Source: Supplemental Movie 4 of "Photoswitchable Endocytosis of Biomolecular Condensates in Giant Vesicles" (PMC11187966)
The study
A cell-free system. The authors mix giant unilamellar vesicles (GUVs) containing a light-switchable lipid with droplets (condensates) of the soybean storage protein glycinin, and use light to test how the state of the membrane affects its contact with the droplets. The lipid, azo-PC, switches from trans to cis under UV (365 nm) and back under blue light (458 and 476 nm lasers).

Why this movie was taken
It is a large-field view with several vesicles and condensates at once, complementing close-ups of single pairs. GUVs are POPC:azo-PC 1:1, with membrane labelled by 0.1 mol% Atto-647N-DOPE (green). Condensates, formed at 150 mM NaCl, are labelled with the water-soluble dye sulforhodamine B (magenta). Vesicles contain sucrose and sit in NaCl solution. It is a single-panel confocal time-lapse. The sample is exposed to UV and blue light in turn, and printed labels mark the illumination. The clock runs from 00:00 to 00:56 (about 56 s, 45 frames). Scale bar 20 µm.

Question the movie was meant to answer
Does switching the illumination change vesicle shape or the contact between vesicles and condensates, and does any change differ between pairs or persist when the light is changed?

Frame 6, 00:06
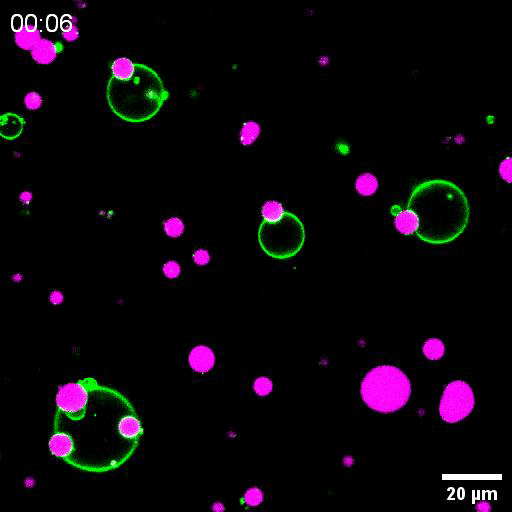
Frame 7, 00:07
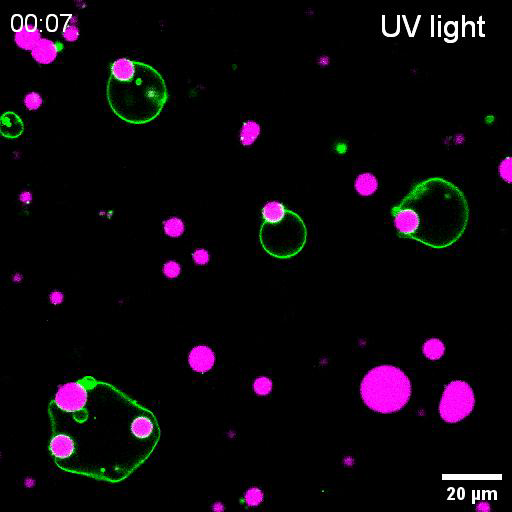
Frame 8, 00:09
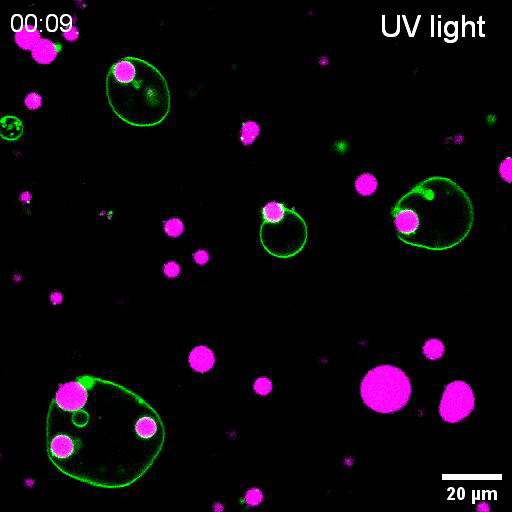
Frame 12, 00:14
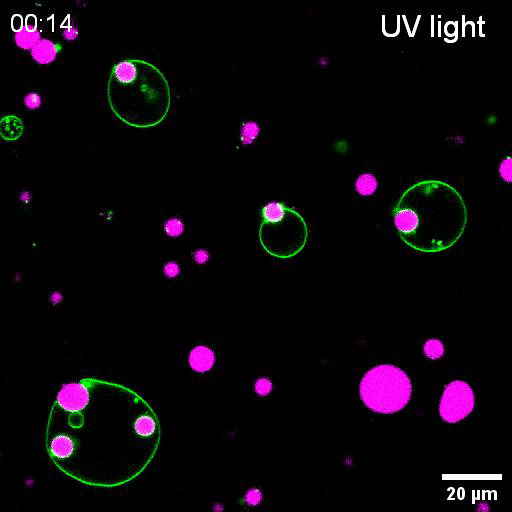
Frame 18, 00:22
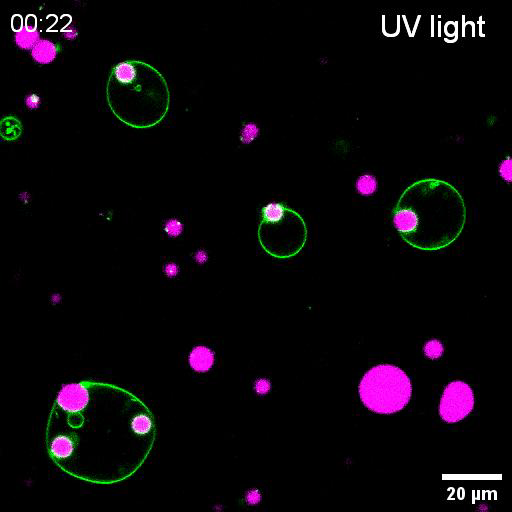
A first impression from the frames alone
A lumenal membrane cap reverses its contact in the opposite sense: round under UV, spread under blue. Before UV a membrane cap lies spread against the inner face of the largest droplet. In the first UV frame it becomes a round ring. It stays beside the droplet for more than 30 s instead of diffusing off, and within about 1-3 s of blue light it is a broad cap again. Outer membranes spread over droplets under UV, so this response is opposite. One reading is an invagination whose neck closes when cis-azo-PC favours inward curvature and opens when tension returns. Another is a separate internal vesicle adhering through the wall. The notes record the shapes but not the reversed sense or the long tethering.

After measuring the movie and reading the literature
Light opens and shuts a droplet-capped membrane pocket
In one artificial vesicle, over one light cycle, a small inward pouch with its mouth on a protein droplet became a closed-looking sphere within about 3 seconds of UV and a wide-mouthed cap again within about 3 seconds of blue light; whether it truly seals, and what drives it, was not tested.

This rests on one clear pocket (1 of 3 droplets on one vesicle), one light cycle, and 0 of 5 other movies. Sealing under UV, membrane continuity of the ring and 3D shape cannot be tested here.

The shape change is real. A membrane cap lies against the lumen side of the largest droplet. In the first UV frame it draws in, by the second it is a round ring touching the droplet, and it stays about 32 s. By the second blue frame it is a broad cap again. Overlap with the droplet goes from 9-10 px to about 0 and back to 8-10 px, while droplet radius and position hold outside the high-gain frames, so the droplet did not refocus. The return is inexact: the cap moved about 2.2 µm and its fitted area and volume changed.

What is the cap? Blue light makes outside SRB visible in frames 34-36 while the lumen stays dark. The cap interior reads 36, 28 and 24; matched-green lumen-side membrane 14, 11 and 15; outside 28-37; lumen near the droplet 3-5. The contrast is clear in two frames and only about two standard errors in the third, over 18-36 pixels, with a slight residual excess when dye is not visible. Vesicles were swollen in sucrose and SRB came with condensates, so an internal vesicle should be dark. After blue, signal on the droplet beneath the cap is under half the flank's, and the membrane line runs round the pouch back to the droplet; before UV this gap is weaker, 60-70% of flank. The best reading is an inward fold of the wall with its mouth on the droplet.

That alters the first reader's claim. Invagination is supported; the opposite sense is not, because apparent wall coverage of the droplet rises under UV, although ring and wall overlap within a pixel there and part of the rise is additive. What closes the mouth, spreading on the droplet or inward spontaneous curvature, is inferred, not tested.

In S2 a bud forms under UV beside the droplet but does not reopen in blue, and its contents could not be measured. A blurred dome on this vesicle's lower-left droplet may be a second case.

The source prints both states in Fig S4a with arrows on other droplets; no passage read describes the pocket, though its physics covers area gain, adhesion and necks. Light-reversible budding without droplets is published, as is azo-PC budding. What remains new is the droplet-capped pouch of outside solution: a new case of a known kind, modest interest. Repeat cycles with steady dye excitation under UV and 3D imaging would settle it.

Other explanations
1. Separate internal vesicle adhering through the wall. For: a round ring beside the droplet for over 30 s; under UV alone it would look the same; before UV signal beneath the cap is 60-70% of flank. Against: outside dye in the cap (clear in 2 of 3 frames) and no full-strength wall beneath it after blue. About 10%.
2. Slices of one unchanged body as the GUV swells and shifts in z. For: single plane, ring fill brightens at frames 27-33, the authors warn about focus. Against: droplet radius and centre constant, and signal beneath the cap changes. As sole cause about 12%; a z contribution is likely.
3. Cap is simply droplet-facing wall. Partly true: it is wall, but separated from the droplet by dyed solution. Same as the favoured reading, not a refutation.
4. Neck closed by negative spontaneous curvature (salt/sugar asymmetry) with new area, not by spreading on the droplet. For: the paper reports such curvature for inward tubes, and S2 forms a closed-looking bud under UV. Against: only location and timing favour spreading. About 40%; both may act.
5. Dye result is crosstalk or compression. For: few pixels, residual excess in frames 37-38. Against: matched-green controls. About 10%.

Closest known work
Nearest is PMC11187966 (the source, opened): same lipid and droplets, the wall spreads on and retreats from droplets, and necks are inferred closed. Left as new: the closed object is a pouch of outside solution beside the droplet, not the droplet.
PMC6096984 (opened, passages): light-driven out-buds with thin neck, reabsorbed under blue in about 2 min, with F-azo; it cites KAON12 vesicles with reversible exo- and endo-budding. Same reversible bud; no droplet.
PMC10625111 (opened, passages): azo-PC GUVs bud outward and reabsorb under UV. Same lipid; no droplet.
PMC9965763 (opened, passages): review of condensate adhesion and closed necks; the passages read concern droplets, not a droplet-capped pocket.
PMC11214096, PMC8433588, PMC10859933: search abstracts only, not opened; related remodelling.
Five searches found no report of a light-gated droplet-capped pocket.

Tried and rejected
- 'Opposite sense' as a distinct response: rejected; apparent wall coverage beneath the cap rises under UV.
- Conservation of pocket area or volume: 52/78/66/68 µm² and 41/65/50/63 µm³ for before, early UV, late UV, blue; neither conserved nor cleanly reversible, single-plane, not used as support.
- Dye test on the S2 bud: 4-13 against lumen 1-3 and outside 15.5, strong green and blur; inconclusive.
- Second pocket on the lower-left droplet: out of focus, suggestive only.
- First dye profile without matched green was confounded by ring membrane; replaced by checks.

